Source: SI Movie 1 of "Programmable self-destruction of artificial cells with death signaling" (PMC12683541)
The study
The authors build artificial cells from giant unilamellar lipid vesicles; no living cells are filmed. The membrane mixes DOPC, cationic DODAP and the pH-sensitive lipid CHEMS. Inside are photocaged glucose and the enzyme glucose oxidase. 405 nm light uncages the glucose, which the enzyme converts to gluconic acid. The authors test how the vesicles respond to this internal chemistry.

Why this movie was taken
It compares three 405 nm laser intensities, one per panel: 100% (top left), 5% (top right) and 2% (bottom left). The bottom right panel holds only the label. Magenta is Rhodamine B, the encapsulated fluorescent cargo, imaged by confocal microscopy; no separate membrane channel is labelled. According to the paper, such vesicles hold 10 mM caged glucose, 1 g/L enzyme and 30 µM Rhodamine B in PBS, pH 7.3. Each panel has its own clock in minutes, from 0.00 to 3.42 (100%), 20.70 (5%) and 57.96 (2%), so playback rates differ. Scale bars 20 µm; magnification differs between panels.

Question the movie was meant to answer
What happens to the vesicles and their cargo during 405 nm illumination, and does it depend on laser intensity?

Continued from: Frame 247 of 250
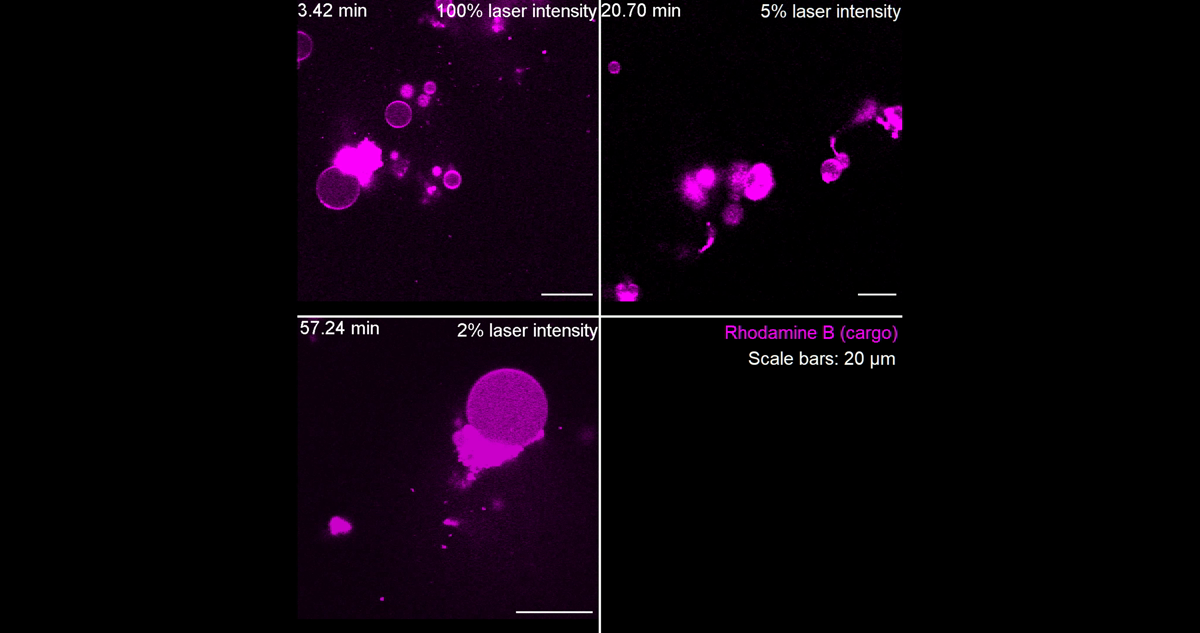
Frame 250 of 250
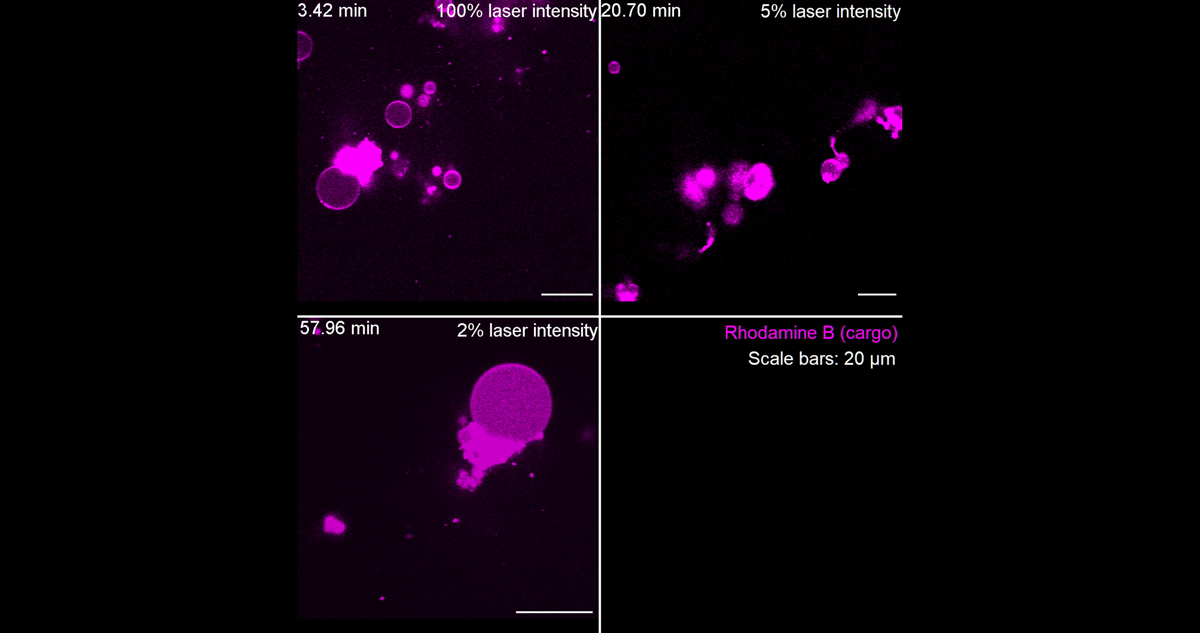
The last artificial cell at 2% remains sealed as its surroundings settle after the neighbour's rupture. By 57.96 min it still holds its Rhodamine B and stays about 21 µm wide with a sharp rim, while the faint haze has mostly cleared. It and the nearby lipid body each move only about 1.5 µm more, so the earlier displacement was mostly a brief recoil or outflow. Most loose specks disperse or leave focus. The lower end of the junction clump resolves into a cluster of tiny rounded bodies, probably small vesicles resealed from burst membrane or brought into focus.

Across the movie, complete bursting starts within about 0.5 min at 100%, near 10.3 min at 5% (after a probable partial burst near 7.8 min) and near 18.9 min at 2%: weaker light delays abrupt cargo release. Similar light doses fit accumulating photoproducts, but survivors at 100% and this one (about 1.16 min equivalent) show that thresholds vary. Without pH readout or enzyme-free and caged-glucose-free controls here, acid remains the likely cause, not a demonstrated one.

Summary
These artificial cells are lipid vesicles in which 405 nm light should free caged glucose. Glucose oxidase should then turn it into gluconic acid, and once the buffer is overcome, protonation of CHEMS and DODAP should weaken the bilayer. The movie shows only the outcome: vesicles hold Rhodamine B, then lose it abruptly, usually within one frame interval and without measurable prior swelling. At 100% the lumen of the large central vesicle dims by about 17% before it bursts; no such loss precedes the large 5% ruptures.

At 100%, bursting starts between 0.18 and 0.54 min, and the large central vesicle is gone by 1.44 min. At 5%, a lipid-capped vesicle narrows by about a fifth between 7.74 and 7.92 min, probably a partial burst; the largest vesicle bursts between 10.26 and 10.44 min, two others by 12.96 and 13.68 min, and most of the rest by 18.54 min. At 2%, the upper vesicle bursts between 18.72 and 19.08 min, another near 23.6 min, a third between 30.96 and 31.32 min, and one about 26 µm across between 56.88 and 57.24 min. The third is supported by a haze that widened and faded; a similar vesicle in view by 39.60 min was probably a different one from outside the focal plane. It stays sealed at 57.96 min. Burst membranes leave clumps, strands and small vesicles.

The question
Illuminated vesicles rupture and release their cargo suddenly, and weaker light delays this: first complete bursts come at about 0.5, 10.4 and 19 min. Frame 7 shows bursting at 100%, frame 46 an escaping dye haze at 5%, and frames 83, 136 and 247 ruptures at 2%.

The answer is clear for cargo fate and for the order of delays, but only partial for dose law and cause. Each intensity has one field with few vesicles. My full-power equivalents assume equal exposure per area and time, yet magnification and frame interval differ, so the apparent dose match is tentative. No pH readout, enzyme-free or caged-glucose-free control separates acid from osmotic or photo-oxidative damage. Gradual changes in apparent width at 2% largely follow drift of the focal plane, so they are not evidence of shrinkage.

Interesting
1. Failure times vary widely within a field, and size does not fix the order: the largest vesicle burst first at 5%, but the largest at 2% lasted past 56 min. Uneven loading or lipid composition is likely. I am confident of the spread, not its cause. Test: record internal pH and enzyme content in single vesicles across many fields.

2. Burst membrane seems to recoil toward adhesion sites, leaving beaded strands and clumps (frames 46, 60, 247), and one capped vesicle apparently lost over a third of its membrane to its cap and resealed (frame 35). Charged giant vesicles are known to burst completely or partially once a pore opens (PMC8188222). I am fairly confident of the retraction at 5%, less so of the resealing. Test: high-speed imaging with a membrane dye, comparing isolated and adhering vesicles.

3. Contacting neighbours often survive a rupture, and several small vesicles remain at 100% and 5%. Released contents may dilute too quickly to harm neighbours, and small radius may lower membrane tension. Survival is clear; the size effect is weak, since some small vesicles may be resealed fragments. Test: burst one chosen vesicle by local illumination, and track size-sorted vesicles with and without catalase or osmotic compensation.

